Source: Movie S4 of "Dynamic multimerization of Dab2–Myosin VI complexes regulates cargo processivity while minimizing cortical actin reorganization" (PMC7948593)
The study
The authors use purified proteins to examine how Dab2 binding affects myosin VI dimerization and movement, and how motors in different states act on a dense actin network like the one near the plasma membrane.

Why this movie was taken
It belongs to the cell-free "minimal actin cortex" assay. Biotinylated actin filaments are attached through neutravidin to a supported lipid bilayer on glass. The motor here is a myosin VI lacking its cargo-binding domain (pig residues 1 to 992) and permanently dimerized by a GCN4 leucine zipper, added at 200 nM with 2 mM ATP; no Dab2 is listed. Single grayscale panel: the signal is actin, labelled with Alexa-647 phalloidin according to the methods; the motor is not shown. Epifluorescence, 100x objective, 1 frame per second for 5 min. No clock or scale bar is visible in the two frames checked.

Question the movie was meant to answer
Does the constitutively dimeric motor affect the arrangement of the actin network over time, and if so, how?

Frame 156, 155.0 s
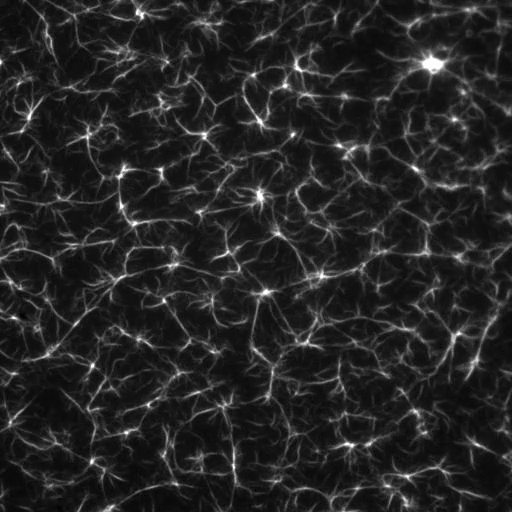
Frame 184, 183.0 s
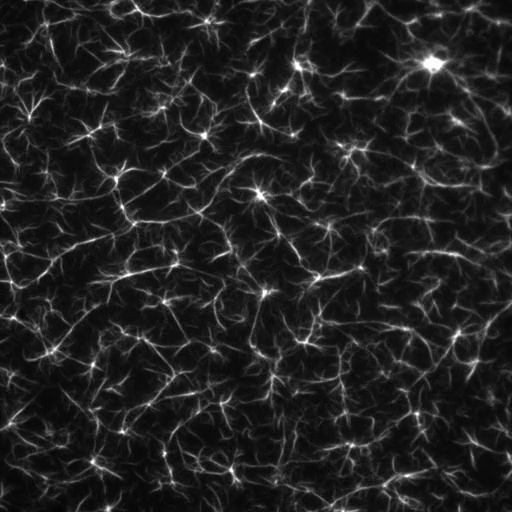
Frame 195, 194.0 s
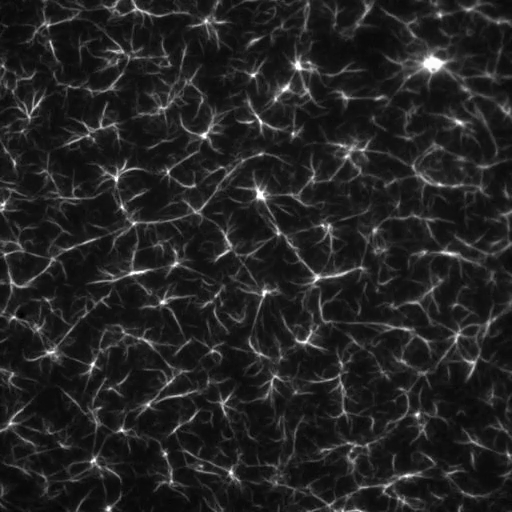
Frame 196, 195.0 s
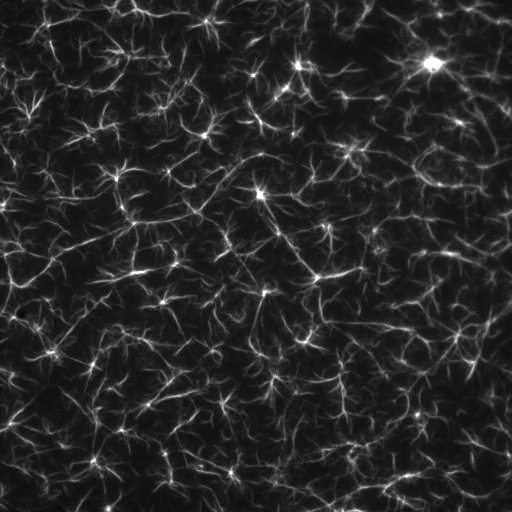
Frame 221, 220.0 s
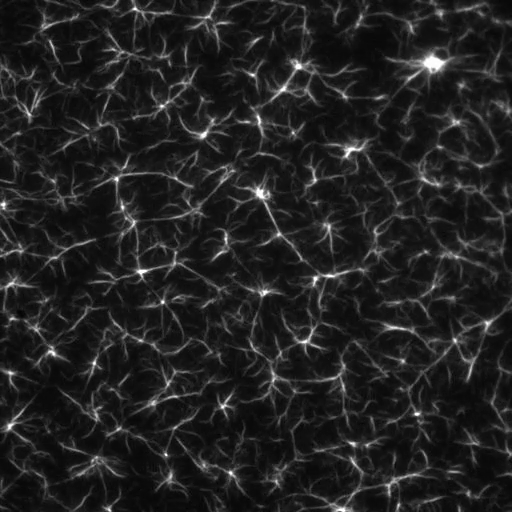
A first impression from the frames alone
One aster is born, matures and loses most of its arms within the recording. This focus becomes a dense core with many short radial filaments by 145-155 s and has a compact core with a strong arm at 183-195 s. From about 214 s it sheds radial filaments, and by 291-300 s it is little more than a bend with a short stub on one straight cable. In many motor-filament systems polarity-sorted asters act as long-lived end states. Here the aster is transient although ATP and motor should still be present. I infer that gain and loss of filaments are both fast enough to give a finite lifetime of a few minutes; falling ATP, motor exhaustion or anchor pulling could also tip the balance. The notes describe its formation and loosening but not this whole life cycle.

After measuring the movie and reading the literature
An actin star grows, then partly thins out
On an artificial membrane with a permanently paired myosin VI motor, one bright star of actin filaments gathers for about two minutes and then loses about 40% of its central actin, and 26 of 143 tracked bright spots in the same movie also rise and then fade.

Tests that cannot be run come first: the motor is invisible in this movie, ATP was not measured, and only one other dimer aster was filmed. Cause is therefore inferred, and that other aster (S6) did not break down.

A permanently dimeric myosin VI pulls membrane-tethered actin into star-shaped foci. The chosen star does shrink. Its core gathers actin from about 70 s, not 128 s, peaks near 216 s and declines to 300 s. Between 218 and 298 s it loses 44% of core actin and 41% of the next shell, against 5% for the rest of the field. Sharpness is steady and the core is clipped most when brightest, so bleaching and defocus explain little.

The arms are not simply shed. Two merge into one thicker arm; a third separates near frame 287 and its inner end draws away. The count goes from about seven to five, so 'loses most of its arms' is too strong.

The behaviour is not unique. Of 143 bright foci tracked in this field, 26 rise and then fall below 60% of peak; 24 of these also pass a local-total and no-relocation check. Since picking peaks favours such shapes, I also compared fixed windows: from 220 to 300 s, 7 of 45 foci lost over a third and 7 of 49 had gained as much; from 140 to 220 s, 5 of 54 and 5 of 45. Gains and losses therefore coexist. Against a full steady state, 42 losses exceed 25 births after 200 s, and bright foci fall from 77 to 61. Against a lifetime set by age, age and time are confounded and many disappearances look like mergers or track swaps. The target's own change is ordinary, 29th percentile.

Falling ATP is weakened by the regenerating mix, but not excluded, since motion slows. Motor loss and filament breakage remain open. My inference is local competition for shared filaments, although nearby foci do not retain the missing actin.

The source shows one aster rising to a plateau (Fig. 6) and counts foci at 300 s (Fig. 7); its supplement adds only legends and kymographs. I found no description of shrinkage. Turnover inside clusters is known for myosin II on membranes (PMC7175421). What is left is a modest new case: some myosin VI dimer foci, in one movie, are not end states.

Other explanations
1. Falling ATP or global slowing, about 12%. For: losses exceed births late, and 10-s image correlation rises 0.88 to 0.95. Against: 2 mM ATP with a regenerating mix; foci fade from 123 s on and others still gain after 220 s. Coarsening also gives slowing. ATP level not measured.
2. Motor loss from the core, about 10%. Untestable in S4. In S6/Fig. 6B motor and actin rise together and plateau with slight late decline, n=1 aster.
3. Filament breakage by motors or light, about 11%. Short pieces abound at 300 s; separation of the lower-left arm could be a break near the core. Not distinguishable at 1 frame/s. Known for myosin II (PMC3545444).
4. Bleaching, about 2%. Field -5% against about -40% in the focus.
5. Defocus or filaments leaving the plane, about 5%. Sharpness stable; local lift-off untested. One of the 26 (number 11) ends in a blurred patch and may be this.

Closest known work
Nearest, PMC7175421 (opened, passages): myosin II filaments on membrane-bound actin show a remodelling state with 'local, transient changes', then clusters merge and jam as ATP falls; motors keep entering clusters and detach at the centre with limited cluster growth. Same: membrane-tethered actin, turnover inside clusters. Differs: myosin II filaments and low ATP. Left as new: individual foci made by a non-filament-forming myosin VI dimer, under regenerated millimolar ATP, losing actin and arms (26 of 143, one movie).
PMC3162599 (opened, passages): actin/fascin/myosin II dynamic steady state; small structures rupture and material moves to larger ones at high ATP. Differs: crosslinker, not membrane-bound.
PMC3545444 (opened, passages): myosin II breaks and compacts membrane-bound actin into foci at 0.1-1 uM ATP.
PMC7616522 (opened, passages): flows, steady-state asters, then ATP-depleted jam.
PMC6171965 (opened, passages): model asters stable unless conditions change; transient asters in Xenopus cells.
Not opened: Reymann et al. (myosin VI on micropatterned actin, cited by the source), not found by search; it could reduce the novelty further.

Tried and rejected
Whole-frame drift (no jump over 0.7 px) and the index-195 dip (tracker seed). A tip tracker locked on the core and was rerun with the core excluded. Focus deaths as lifetimes: rejected, 40 of 52 non-fading deaths lie beside another focus. Transfer of actin to the nearest neighbours: not supported. Near-steady population: weakened by 42 losses against 25 births late and by falling counts. Tracker control: S5 gives 6 qualifying foci against 143, none fading below 60%, too few for a strong null. The 26 rise-and-fall foci were re-measured and viewed; choosing each focus at its peak favours rise-and-fall, so the unselected window counts are the fairer test. S6 cores are partly clipped (34-67% of green core pixels).

